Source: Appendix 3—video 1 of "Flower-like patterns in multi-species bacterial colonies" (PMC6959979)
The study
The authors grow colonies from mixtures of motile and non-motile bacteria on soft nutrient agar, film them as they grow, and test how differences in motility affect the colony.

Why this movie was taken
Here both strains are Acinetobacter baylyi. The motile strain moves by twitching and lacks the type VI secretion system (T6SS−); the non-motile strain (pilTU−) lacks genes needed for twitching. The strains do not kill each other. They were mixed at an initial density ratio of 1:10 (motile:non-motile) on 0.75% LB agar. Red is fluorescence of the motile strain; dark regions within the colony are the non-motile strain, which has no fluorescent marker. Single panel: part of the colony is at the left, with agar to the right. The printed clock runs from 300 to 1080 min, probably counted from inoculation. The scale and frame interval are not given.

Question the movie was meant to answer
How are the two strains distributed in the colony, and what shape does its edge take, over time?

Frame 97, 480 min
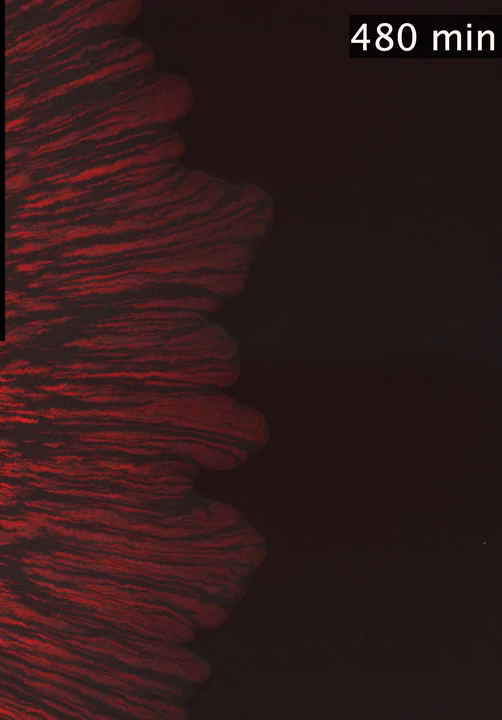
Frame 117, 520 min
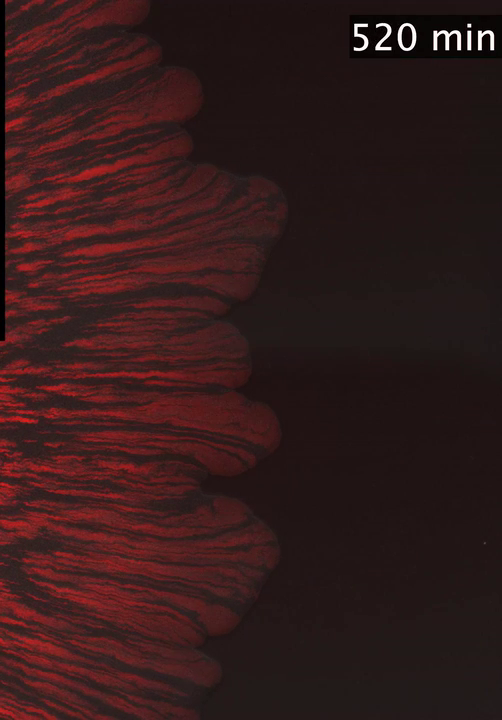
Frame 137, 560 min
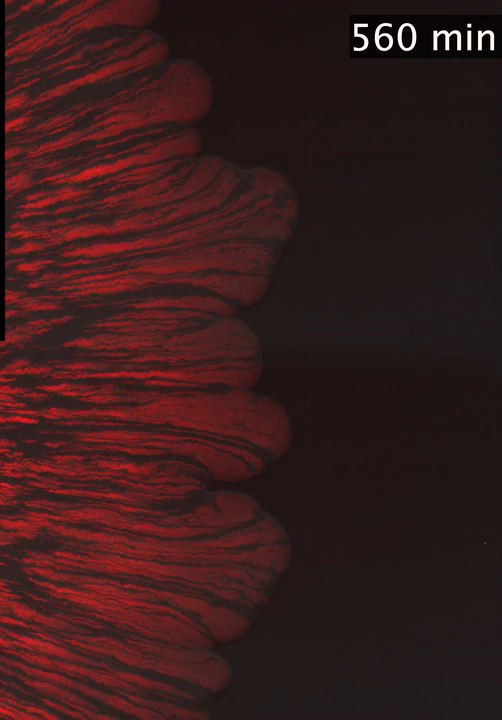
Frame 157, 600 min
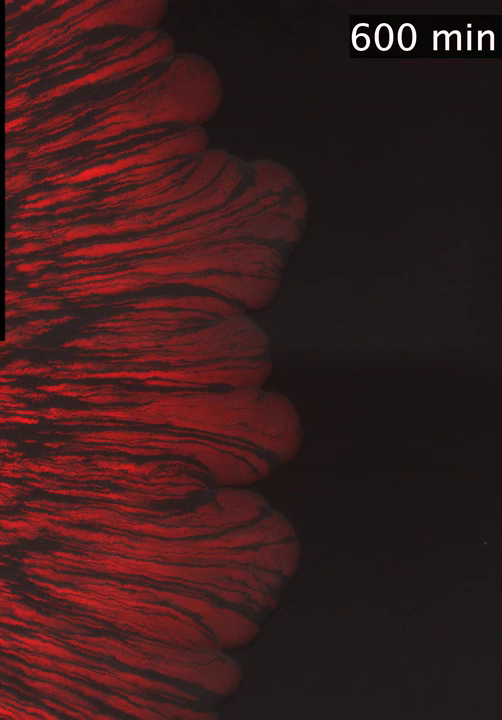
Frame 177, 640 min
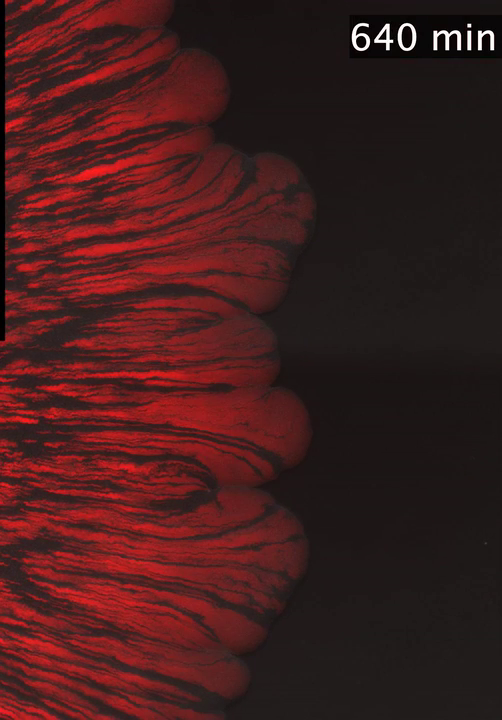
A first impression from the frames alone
Small pilTU− pockets mark the places where a motile lobe later divides. Seen: one angular lobe becomes at least three rounded bumps. A dark strand or isolated dark patch lies directly behind the shoulder cleft and behind the tip dent. The patches are present before the dents are obvious, and they stay fixed while the dents deepen. The narrow lobe has almost pure motile fluorescence at its tip and does not divide. Inference: a small non-motile pocket can seed a division that persists after the pocket itself is left behind, so the edge keeps a memory of local composition long after contact is lost. The opposite order, with a dent trapping non-motile cells, remains possible, especially at the shoulder.

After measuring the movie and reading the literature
Non-motile streak at colony edge precedes dent
In one mixed colony, a dark streak of non-motile bacteria sat at a smooth stretch of edge for hours before a dent formed there and stayed connected to that dent, but this order held for only 2 of the 10 dents present at the end, so dark pockets do not generally mark where an edge will divide.

The colony mixes twitching, red Acinetobacter with dark cells that cannot twitch. The first reader proposed that small dark pockets mark where a lobe later divides, and that the division persists after the pocket is left behind.

As a general rule this fails. Of 10 dents at the end, only 2 had a clearly dark rim throughout the four time points before they formed. Along the whole edge, dark rims did not forecast dents, and dark points became concave no more consistently than bright ones. The reverse trend, concave places later becoming darker, was present in every test, though colony thickness also alters brightness.

At one of the reader's sites the order is right. At the upper tip dent the rim was dark from frame 75 while convex, and concave only from about frame 215, some 280 minutes later; the dent grew to 6 pixels against a floor near half a pixel. The lower tip dent is similar but shallow. The shoulder was already slightly concave before its rim was dark, and so was the notch below. The one nearly pure red lobe did not divide.

The memory claim gets a mixed answer. The patch at the upper tip stays put, but a dark line joins it to the cusp over 50 pixels, much darker than behind most other cusps. Contact was kept there. At the shoulder it was lost: the dent merged into a cleft with almost no dark line, and a second deep cleft also outlasts its pocket. Both are places where round lobes meet, so geometry explains them without memory. A streak in the lower lobe, as dark at the rim, gave a dent of 2 to 3 pixels that disappeared about 120 minutes after the rim darkness went.

The likeliest account at the upper tip is the source paper's: slow cells carried at the front hold it back and motile sectors bulge past. The authors' simulation shows that lead. In Video 6, lobes form only on the E. coli side while the A. baylyi side stays smooth, seen by eye and in another species pair. That the dark cells cause the slowing is untested here; it needs placed patches with motile controls and replicates.

The paper reports the pattern and mechanism, with what looks like this region as an endpoint. Obstacle experiments already describe kinks that outlast contact and then heal. What is left is small: the order at two dents, and one dent that kept its streak against one that lost it, in a single colony.

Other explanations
1. Dents collect non-motile cells (reverse order). FOR: convexity forecast later redness in all 18 tests (+0.066 to +0.199, none of 60 shifted nulls as large); A and D were concave first. AGAINST: B and E dark first. Thickness also changes brightness and could inflate this trend. Likelihood 15% at B, 60% at A and D.
2. Geometry: expanding lobes meet and keep a cusp. FOR: the clefts at y=116 and y=490 persist with weak dark lines; the y=490 seam fades from -1.45 at 6 px to -0.17 at 50 px, which also shows that a thin valley near a cusp can look dark without non-motile cells. AGAINST: no explanation for a new dent in the convex tip; B stays dark 50 px back. Likelihood 15% at B, 70% for those clefts.
3. Memory of a pocket left behind. FOR: the shoulder/y=116 and y=490 clefts outlast their dark pockets (2 cases); E's dent outlasted rim darkness for about 120 min. AGAINST: B and C kept contact, E's dent vanished, and both lasting cases are lobe collisions. Likelihood 10% as a distinct mechanism.
4. Artefact. FOR: frame-200 display jump falls just before B's onset; late red saturates. AGAINST: per-frame background subtraction; B deepens to ten times the floor, and the outline is visible in green. Likelihood under 3%.

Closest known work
PMC6959979 (source; opened) is nearest: same mechanism, same mixture. Left as new: the time order at single dents (2 of 10) and one dent that disappeared after its streak left the rim.
PMC4690605 (opened passages): phage fronts passing a resistant obstacle keep a kink after contact that slowly heals. Same: local slowing, persistence, healing, so lasting or healing dents are not new in kind. Differs: fixed obstacle, not a carried strain.
PMC6513619 (opened passages): rough agar pins stretches of an E. coli front; differs in cause.
Seen only in search: PMC13687236, theory of fingering with different mobilities; PMC11868832, pilU mutant with thick slow edge.

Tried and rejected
Edge-wide lead-lag at three depths and delays with shifted nulls: no support for dark-first (first version). Backward tracing of cusps: mostly not dark before onset. Fate of dark versus bright rim points: no consistent enrichment.
Simulation control: first run failed because the two panels were misaligned; realigned, it gave same-time r -0.80 and -0.56 and density to later protrusion -0.12 to -0.22 (null sd 0.014-0.029), but also protrusion to later density +0.10 to +0.21 late and -0.04 to -0.05 early. It uses radial protrusion, not curvature, so it is only an approximate control.
The straight-line strand contrast in a check can be contaminated by thin valleys and outside agar near cusps; a check repeats it inside the mask with other cusps as comparison. E's node in a check slid along the rim, so a check rescans the whole lobe face. Patch positions in a check jump along strands. The upper-left lobe gave no value in a check.

